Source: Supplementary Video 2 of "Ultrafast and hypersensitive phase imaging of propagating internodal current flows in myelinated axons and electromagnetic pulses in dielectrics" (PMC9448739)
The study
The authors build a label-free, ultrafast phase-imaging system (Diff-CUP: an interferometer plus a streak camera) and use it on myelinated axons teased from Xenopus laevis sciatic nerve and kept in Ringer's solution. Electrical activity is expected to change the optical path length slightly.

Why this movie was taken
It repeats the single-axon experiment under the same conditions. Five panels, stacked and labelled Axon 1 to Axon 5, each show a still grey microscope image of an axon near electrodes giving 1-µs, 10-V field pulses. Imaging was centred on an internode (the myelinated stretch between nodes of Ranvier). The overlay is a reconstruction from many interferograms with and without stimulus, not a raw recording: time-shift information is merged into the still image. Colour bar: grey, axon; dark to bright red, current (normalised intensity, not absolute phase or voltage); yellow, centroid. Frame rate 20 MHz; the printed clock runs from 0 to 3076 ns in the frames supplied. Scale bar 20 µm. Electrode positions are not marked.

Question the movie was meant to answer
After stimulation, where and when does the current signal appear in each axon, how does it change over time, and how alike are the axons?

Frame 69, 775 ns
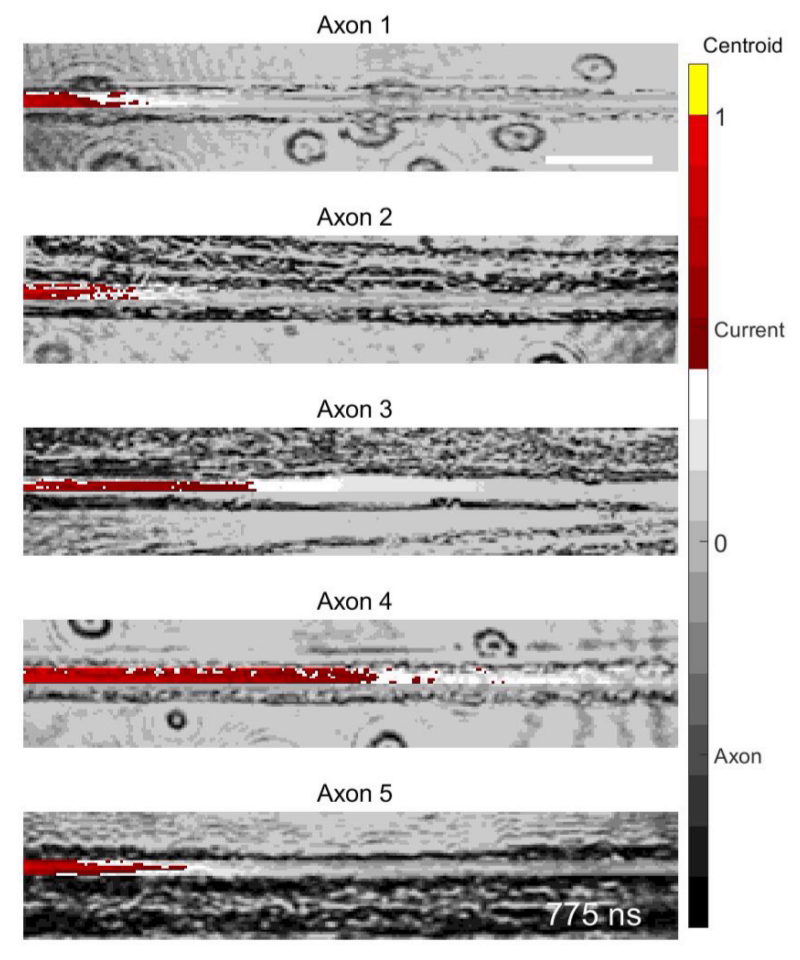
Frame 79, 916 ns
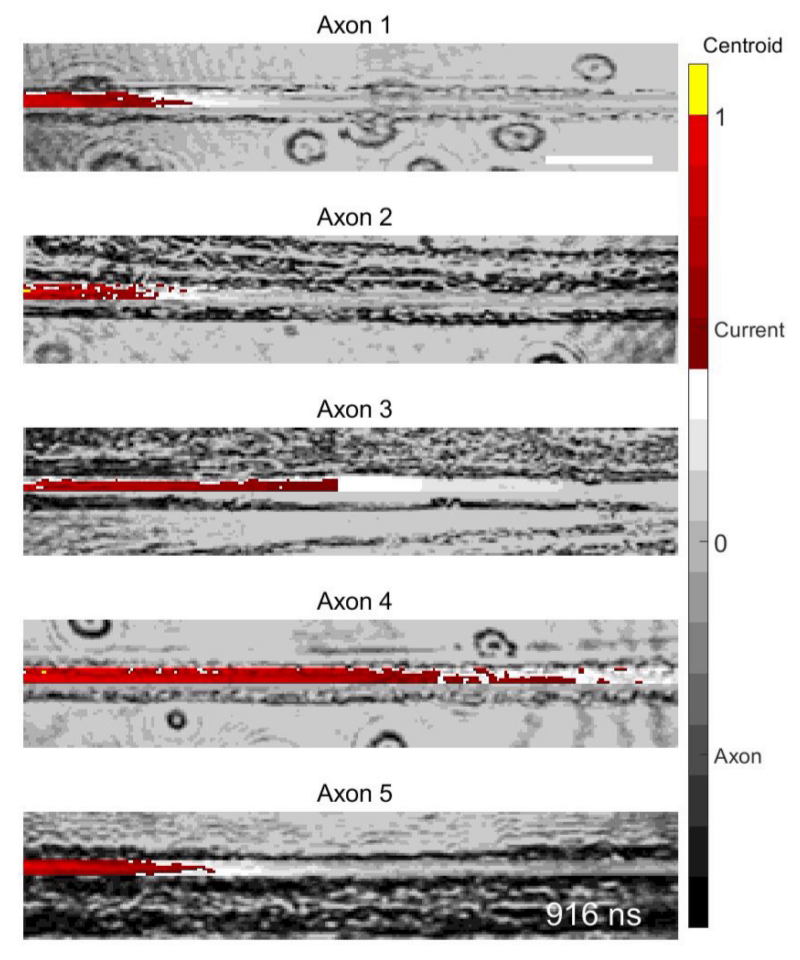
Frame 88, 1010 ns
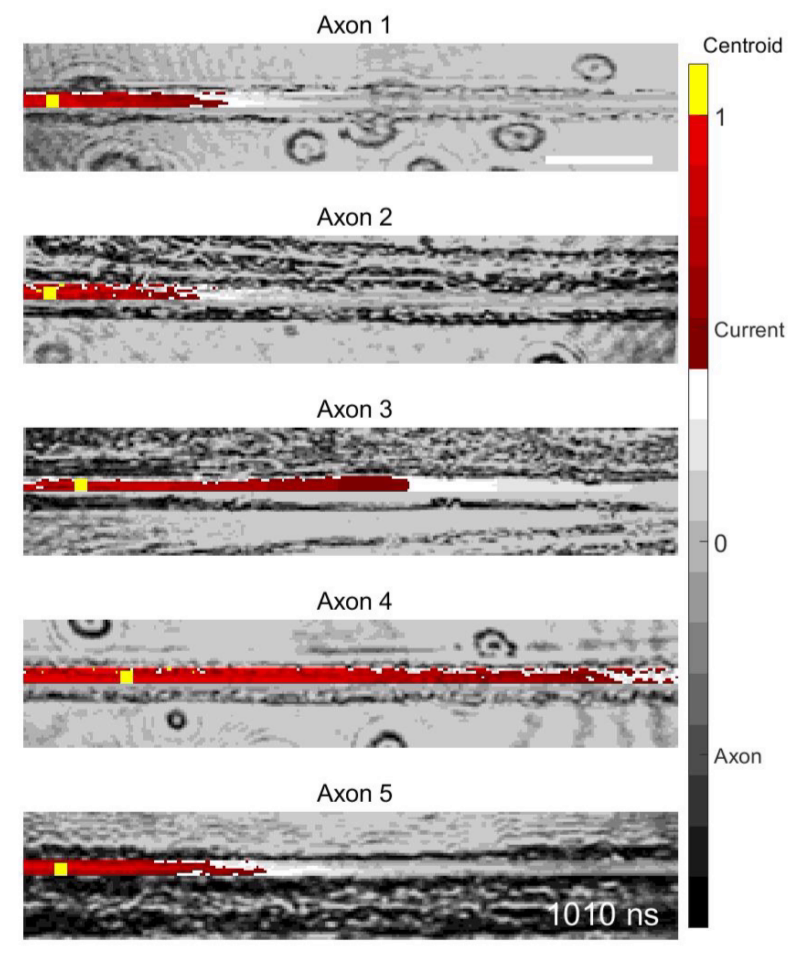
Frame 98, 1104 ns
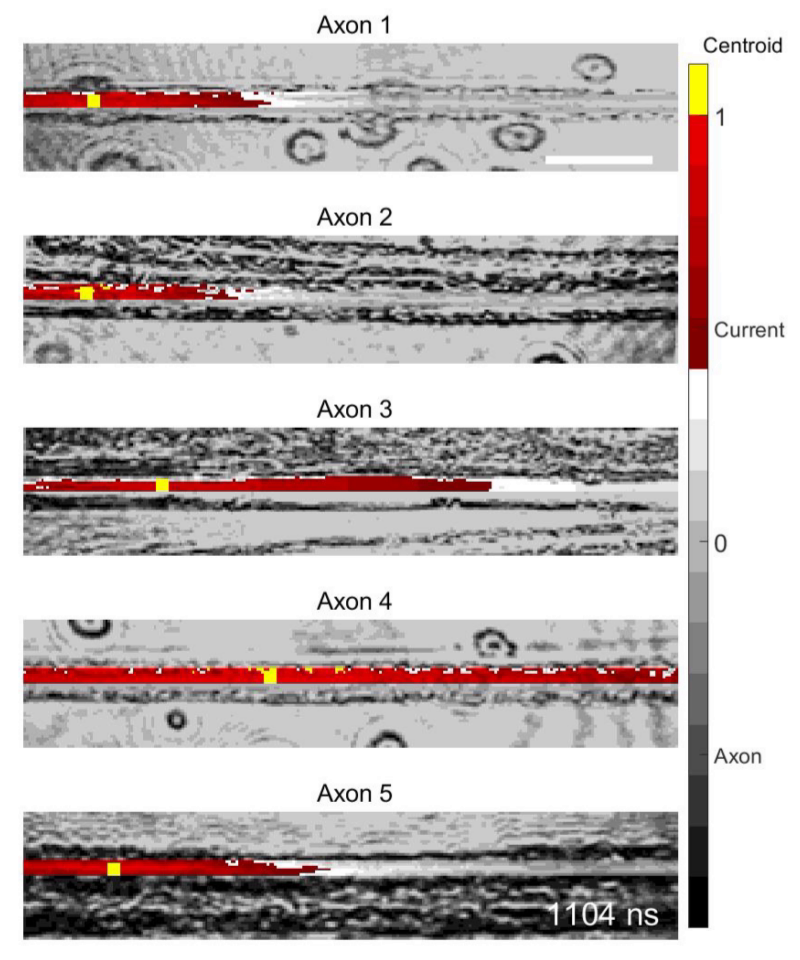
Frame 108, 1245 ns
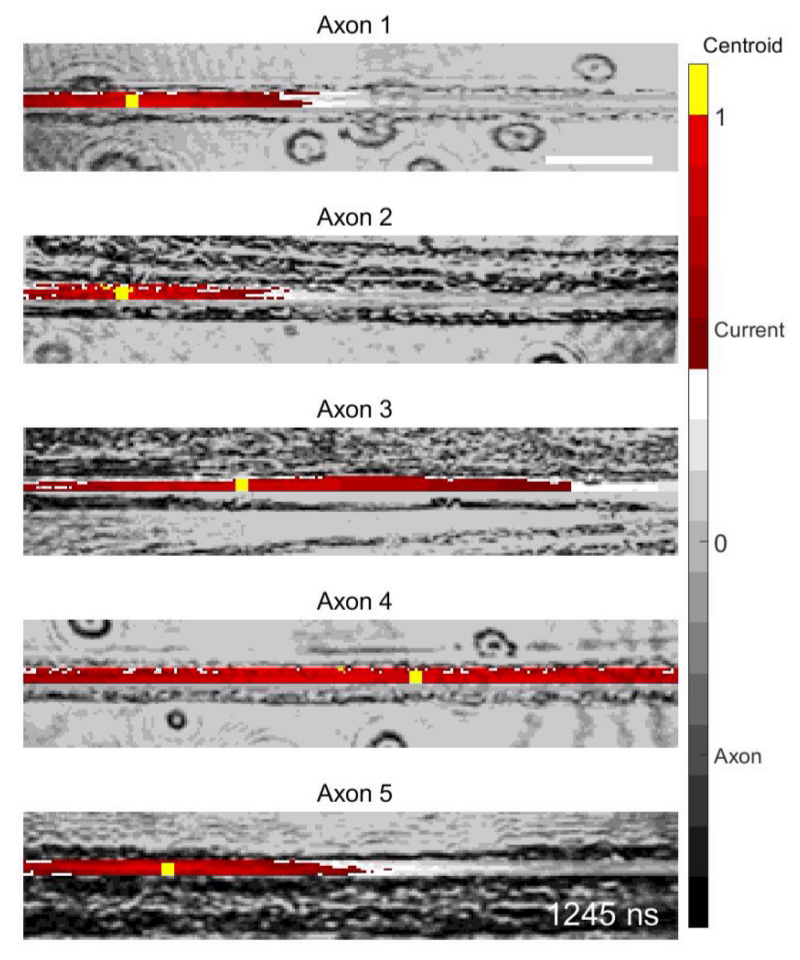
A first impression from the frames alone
All five crests trace back to the same instant and place, at the edge of the view. Seen: extrapolating the centroid positions in frames 83 and 88 at each fibre's own speed puts every crest at the entry edge at about frame 81, within roughly a frame (about 12 ns of movie time). Inference: a source even a few µm outside the view would make slow fibres noticeably later than fast ones, because speeds differ nearly fourfold. It is unlikely that an electrode or node lay at the image edge in five preparations, so entry times were probably aligned during reconstruction. If they were not, the excitation site really is at that edge.

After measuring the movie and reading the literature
Shared start of five nerve pulses was imposed
In this movie the pulses in all five nerve fibres start at the same image edge within about 5 billionths of a second of each other and then move in proportion to the speeds the authors list, so the shared start was very probably set when the movie was drawn and says little about where or when the fibres were excited.

What cannot be tested comes first: the paper gives no trigger-referenced delays, electrode distances or movie code, so how the movie was drawn is inferred. What is seen is firm. In 5 of 5 axons the crest, tracked over the whole field, extrapolates to the left edge between frames 80.5 and 80.9, a spread of 4.5 ns, although speeds differ fourfold. Two other estimates give 4.2 and 5.5 ns. Fitted together, the five share one origin at frame 81.03, a third of a micrometre from the edge.

Real excitation should not look like this. A shared source just 2 um outside the view would separate fast and slow fibres by 25 ns, and one 10 um away by 127 ns. Electrodes were placed near the axon and adjusted for fringe width. The schematic shows them near one side of the field, which fits the direction of travel but not sub-micrometre repeatability.

The paper's own figures point the same way. Processed curves from four preparations carry the marked signal in different windows, about 14-21, 7-15, 17-25 and 12.5-21.5 us. The one plotted fit leaves its starting time uncertain by about 0.2 us, by my reading. Crests in the movie are nearly straight and their speeds are proportional to the tabulated ones in 5 of 5 axons, r = 0.99997. Methods say that time-shift information was merged into a still image. In the other axon movie the experimental crest is also straight, while the simulated one is curved, so the tracker can see other behaviour.

Some measurements do not fit neatly. Movie speeds run 4-5% above the table, perhaps from scale calibration; axon 4 departs 1.4% from exact proportion; the whole-number clock step of the shared origin is not exactly repeated in Video 1 (29.8-29.9); and the duration of the red band varies between axons, so I cannot show one pasted pulse shape. The curves use a streak-window time base with adjustable delays, so part of the spread between preparations may be retuning.

I conclude, at 0.93, that the common start is a display convention in these five panels, and at 0.8 that each crest is the fitted line itself. The paper supplies the ingredients without stating the alignment; the one search for comments found none. This neither supports nor weakens the measured speeds. It means that this movie should not be used to compare latency, launch site or steadiness of speed among these axons. Shifting the field along one axon, with known electrode distance and trigger time, would settle it.

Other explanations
(a) Excitation truly at the edge of view in all five axons: 0.02. For: Supp Fig 9 schematic puts electrodes near one edge, with an internode about the size of the field. Against: electrodes were placed 'near the axon' and adjusted for fringe width, the internode centred in the field; agreement to <0.5 um in 5 of 5 is implausible and also needs one identical delay from stimulus to crest. Untested directly.
(b) Experimental delay tuning alone: 0.04. For: the authors adjusted stimulus delay to the streak window, each instrument having its own delay. Against: processed curves still differ by microseconds, and tuning cannot readily give 4.5 ns agreement extrapolated exactly to the image edge.
(c) Tracker bias toward the edge: <0.01. Clipped markers excluded; three estimates agree; the same method finds frame 120 and a curved simulated track in Video 1.
(d) Template matching pulls peaks to one time: <0.02. The template is a Gaussian of set width, not set time, and matched curves differ in 11a.

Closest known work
Nearest: PMC9448739 (the source, opened). Same: the speeds, the fitting method and the statement that time shifts were merged into a still image. Left over: the measured common origin of 5 of 5 crests and the caution that follows; a note about a display, not new biology. Others opened: PMC10826888 (CUP tutorial, Diff-CUP passages) repeats the 100 +/- 26 m/s and the correlation curves, nothing on entry alignment in the passages read. PMC6290013 (interferometric imaging of action potentials) also averages and template-matches, but states that its movies are aligned to an electrical spike. PMC6978798 (periaxonal nanocircuit) finds non-uniform onset latency within an internode, unlike the straight crests here; different preparation and timescale. One search for comments or reanalyses returned none.

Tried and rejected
A single real source micrometres outside the view: the regression puts the shared origin 0.34 um inside the edge, comparable to marker offset. Acceleration in the field: quadratic terms negligible. One pasted pulse shape: red durations 59-81 frames depend on the grey beneath, inconclusive, not used. Whole-number clock step as proof: kept only as a supporting detail, since Video 1 lands at 29.8-29.9. First reading of Video 1's scale bar failed; re-measured as 85 px in a check.

